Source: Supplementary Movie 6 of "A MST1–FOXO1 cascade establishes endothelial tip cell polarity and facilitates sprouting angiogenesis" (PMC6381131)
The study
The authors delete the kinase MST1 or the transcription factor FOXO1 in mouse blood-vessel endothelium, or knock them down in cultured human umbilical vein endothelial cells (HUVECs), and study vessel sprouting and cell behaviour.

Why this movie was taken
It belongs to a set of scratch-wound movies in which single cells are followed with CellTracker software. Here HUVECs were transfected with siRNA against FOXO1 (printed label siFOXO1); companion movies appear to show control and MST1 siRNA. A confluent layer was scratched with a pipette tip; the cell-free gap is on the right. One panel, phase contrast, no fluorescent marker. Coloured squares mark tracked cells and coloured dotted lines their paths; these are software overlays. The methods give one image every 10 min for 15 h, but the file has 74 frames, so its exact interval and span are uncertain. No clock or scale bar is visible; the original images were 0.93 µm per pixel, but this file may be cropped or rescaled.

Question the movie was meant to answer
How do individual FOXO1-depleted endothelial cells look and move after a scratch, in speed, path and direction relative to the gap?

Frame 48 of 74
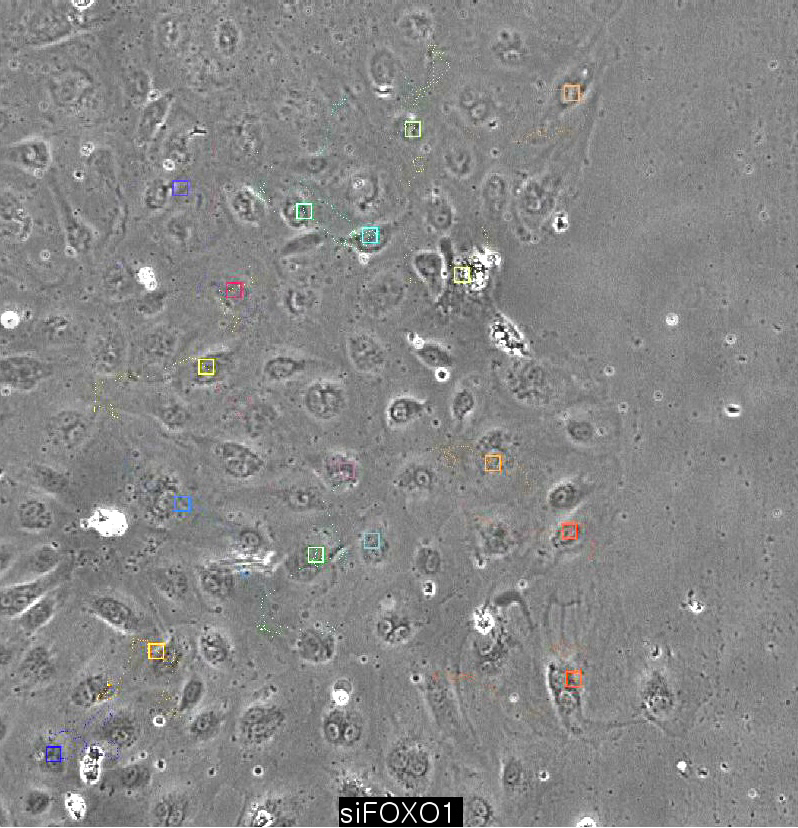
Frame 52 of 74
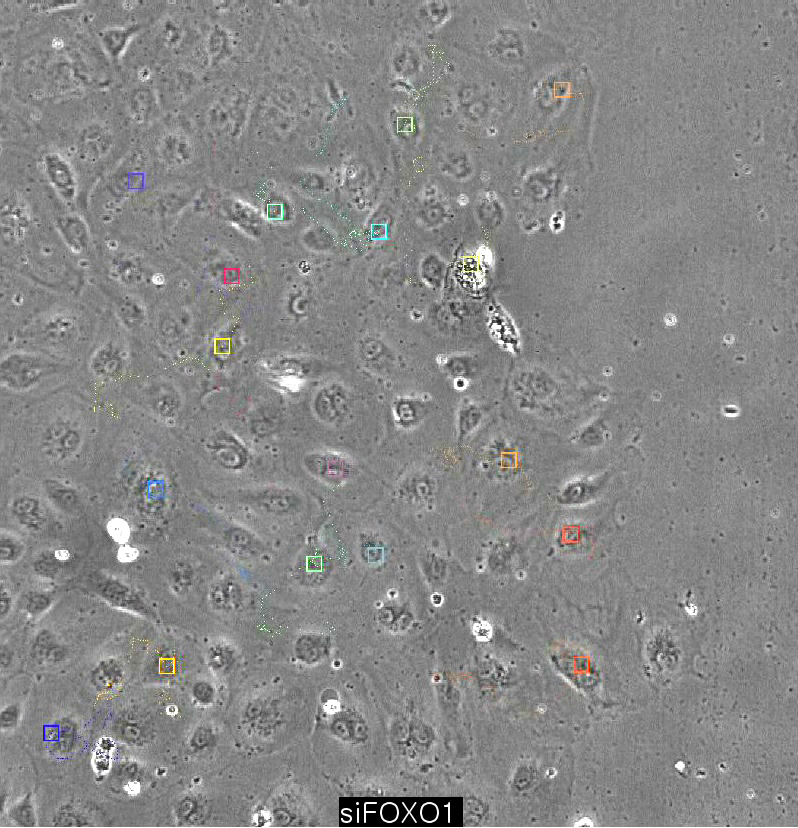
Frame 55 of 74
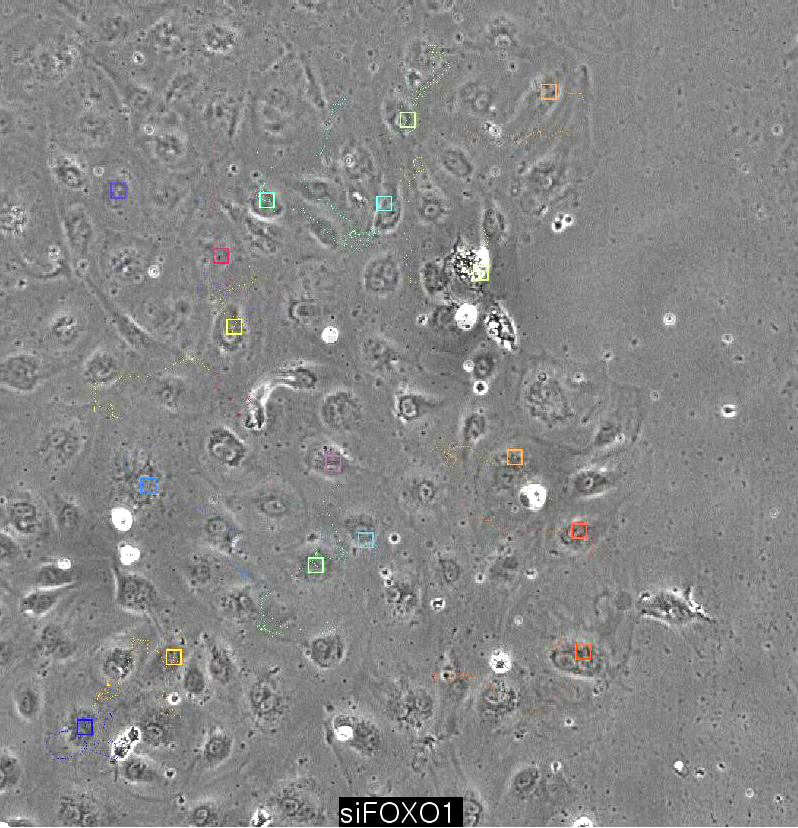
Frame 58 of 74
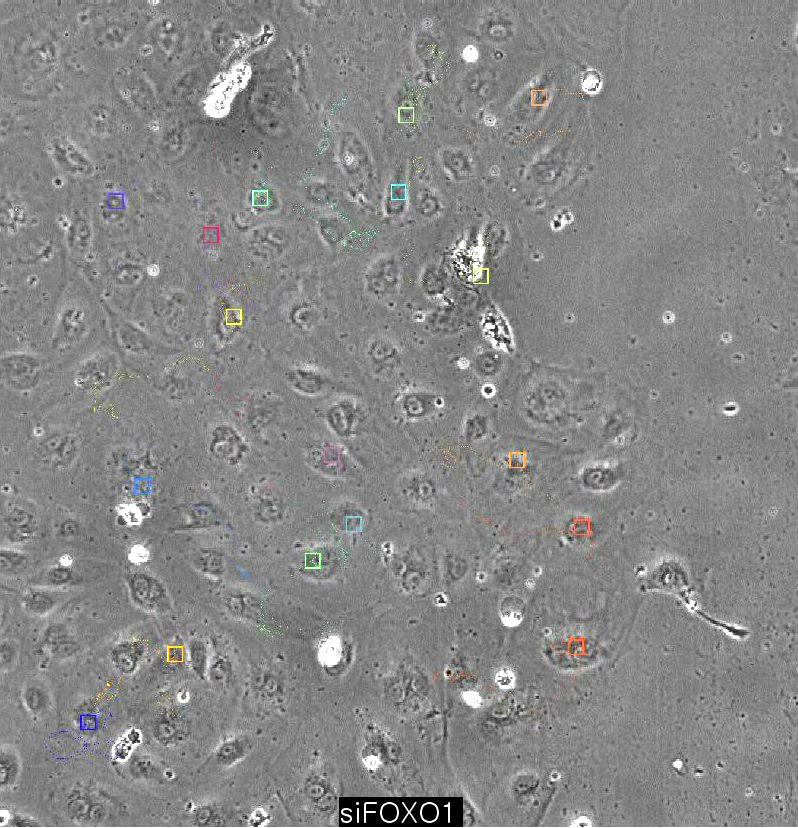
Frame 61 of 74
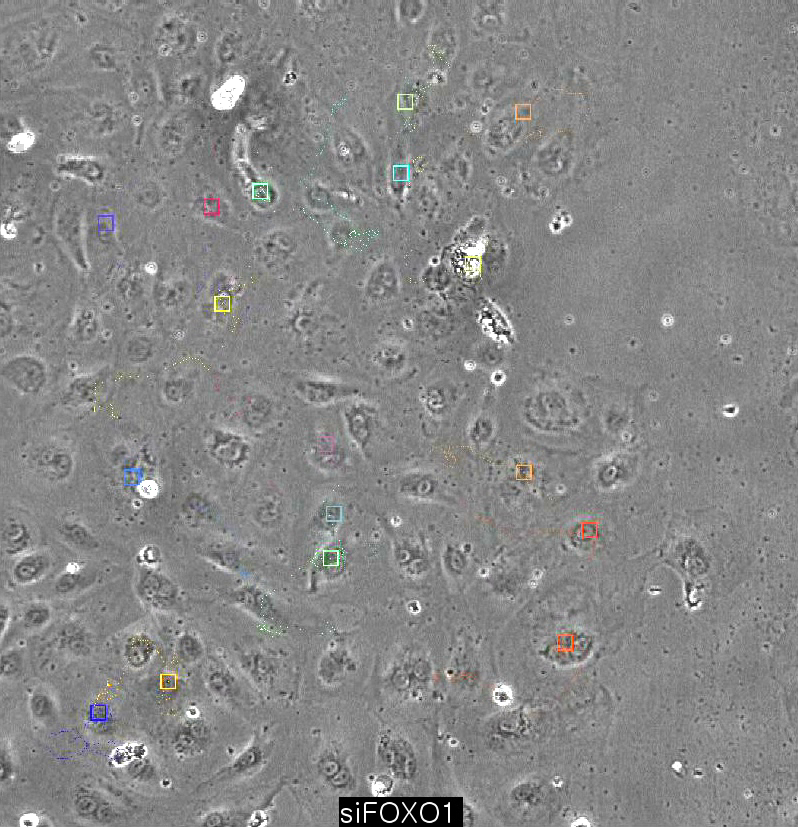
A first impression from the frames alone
A pair of neighbouring cells orbits about three quarters of a turn inside the sheet, after turning the other way earlier. Seen, from marker positions read by eye: the line joining the two cells points gapward at about frames 48-51, then along the wound at about 61, backward at about 65 and along the wound the other way by 69-70. That is roughly 260-270 degrees in one sense, at about one cell diameter. From frames 1 to 51 the same line had turned slowly by roughly 90 degrees in the opposite sense while the cells drew closer. The notes recorded only separate slides. Established: endothelial pairs confined on adhesive islands can rotate about each other. Inference: a pair held by a junction, with opposed polarities, could spin inside a sheet and spend its motility without wound-directed progress, giving bent tracks and low net-to-path ratios. Passive rolling in a local shear flow is an alternative.

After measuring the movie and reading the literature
Two vessel-lining cells circle past each other
In one sheet of FOXO1-depleted endothelial cells, one pair of neighbours (1 of 767 close pairs) swung about three quarters of a turn around each other in five hours and then parted, which looks more like one cell looping round a passing neighbour than a spinning pair.

One pair of neighbouring FOXO1-depleted endothelial cells, in one wounded sheet, did swing around each other as the first reader saw. What could not be tested comes first: without VE-cadherin or Golgi labels, contact guidance and active drive are inferences, and with one field per condition no link to FOXO1 can be made.

What is seen is firm. Overlay markers turn by about 275-280 degrees between frames 50 and 73 and stay on their nuclei. Movie 3 is the same field, flipped and free of overlay. There a large cell, apparently with two nuclei, and a small one are easy to tell apart, and tracking gives a one-way turn of 265 degrees over 30 images, or 5 h at the stated 10 min. A swap is excluded.

The event is less like an orbit than reported. The cells close from 74 to 35 pixels, a bright band joins them while their line sweeps about 185 degrees, and they part to 97 pixels. The large cell travels on persistently (net 119 on a path of 146 pixels), while the small one loops back close to its start (17 on 172). A held pair should keep its spacing. The alleged earlier turn happened with the cells far apart and a third cell between or beside them. Neighbours shifted weakly in the opposite sense, so the sheet did not roll the pair, though only two lay very close.

The counts limit the claim. This pair had the largest turn in the census, 1 of 767 close siFOXO1 pairs above 240 degrees. Above 180 degrees there were 3 of 767 (two sharing a cell), 0 of 1680 in control and 1 of 1290 in siMST1; above 120 degrees 3.4, 2.0 and 1.7%. But pairing the movements of distant siFOXO1 cells gave 35 of 8460 above 180 degrees, the same rate, and 0 above 240. Close pairs overall turned less than such pairings. Chance meeting of independently moving cells therefore remains a serious rival.

The best reading is a walk-past with the smaller cell looping round the larger. Simulated colliding cells on stripes do this, beginning like pair rotation and ending in separation; pairs confined to islands rotate persistently. What is left as new is one unconfined example.

The paper reports and plots low persistence of siFOXO1 cells and draws these tracks singly; pair motion was not found. My own patch tracks did not clearly reproduce lower persistence than control. Handedness cannot be read, since the published versions are mirror images. Result: real, single and largely ordinary.

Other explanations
1. Independent motion of two close cells, no interaction (about 30%). For: large turns occur at the rate expected from unrelated movements (0.39% against 0.41% above 180 deg). Against: a bright boundary is seen during the fast phase, and none of 8460 pairings reached 240 deg. That last point is weak, as the draws reuse the same tracks and the pair was chosen for being striking.

2. Persistent junction-held spinning pair, the first reader's inference (about 7%). For: one-way turn with a visible boundary. Against: separation almost trebled from its minimum, the large cell travelled on, the small one returned to its start, and less than one turn was completed.

3. Passive rolling in a local swirl or shear (about 3%). Against: neighbours' median turn has the opposite sign. The nearest ring has two tracked cells, and shear was not fitted.

4. Marker swap, drift or repeated frames: rejected by the unlabelled movie and distinguishable cells.

5. Effect of FOXO1 loss: untested in replicate fields. Above 180 deg: siFOXO1 3 of 767 (two involve the same cell, so at most two events), siCont 0 of 1680, siMST1 1 of 1290. Above 120 deg: 26 of 767 (3.4%), 34 of 1680 (2.0%), 22 of 1290 (1.7%). The 120 deg counts lean towards siFOXO1, but pairs share cells, cells can be seeded twice, the tracker can slip, and there is one field per condition.

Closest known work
Nearest opened: PMC5161303 (by keyword), a model of colliding cells on stripes. Same: a walk-past starts with coordinated motion resembling pair rotation, then the cells separate; strong adhesion with front repolarisation gives persistently rotating pairs. Differs: simulation and narrow confinement. Left as new: one example of a longer, 265 deg pass inside an unconfined endothelial sheet.

PMC4824460, opened by keyword: pairs on adhesive islands rotate persistently and can stop and resume in either direction. Differs: isolated and confined.

PMC9943890, opened by keyword: rotation in freely expanding T84 colonies. Differs: colony-scale, epithelial.

PMC6240100, opened by keyword: endothelial cells interchange positions, dependent on PI3K; includes HUVEC scratch assays. Differs: no pair turning in the passages read.

PMC7075903, abstract opening only: swirl-like correlations in monolayers.

PMC3044241 (collective motion in endothelial monolayers) and PMC4205601 (rotation on micropatterns) could not be opened, so they may hold a closer match.

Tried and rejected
Marker swap or drift: rejected with movie 3. Rotation by the surrounding sheet: neighbours turn the other way. Earlier counter-turn as a pair rotation: rejected. My first wording, two wandering cells: withdrawn, since the large cell was persistent (0.82) and only the small one looped (0.10). Low persistence as my own finding: withdrawn. Ratios of median net to median path in my patch tracks were 0.66, 0.86, 0.77 (siFOXO1) and 0.83, 0.87, 0.78 (siCont) in the three windows, nearly equal in two, so low persistence rests on the paper. Handedness: not interpretable, as movies 3 and 6 are mirror images. Pairs with median spacing above 80 px: none above 180 deg, but angles change less at larger spacing. First registration failed, repeated in a check. An overlapping-window census gave no output; three windows per movie were used.

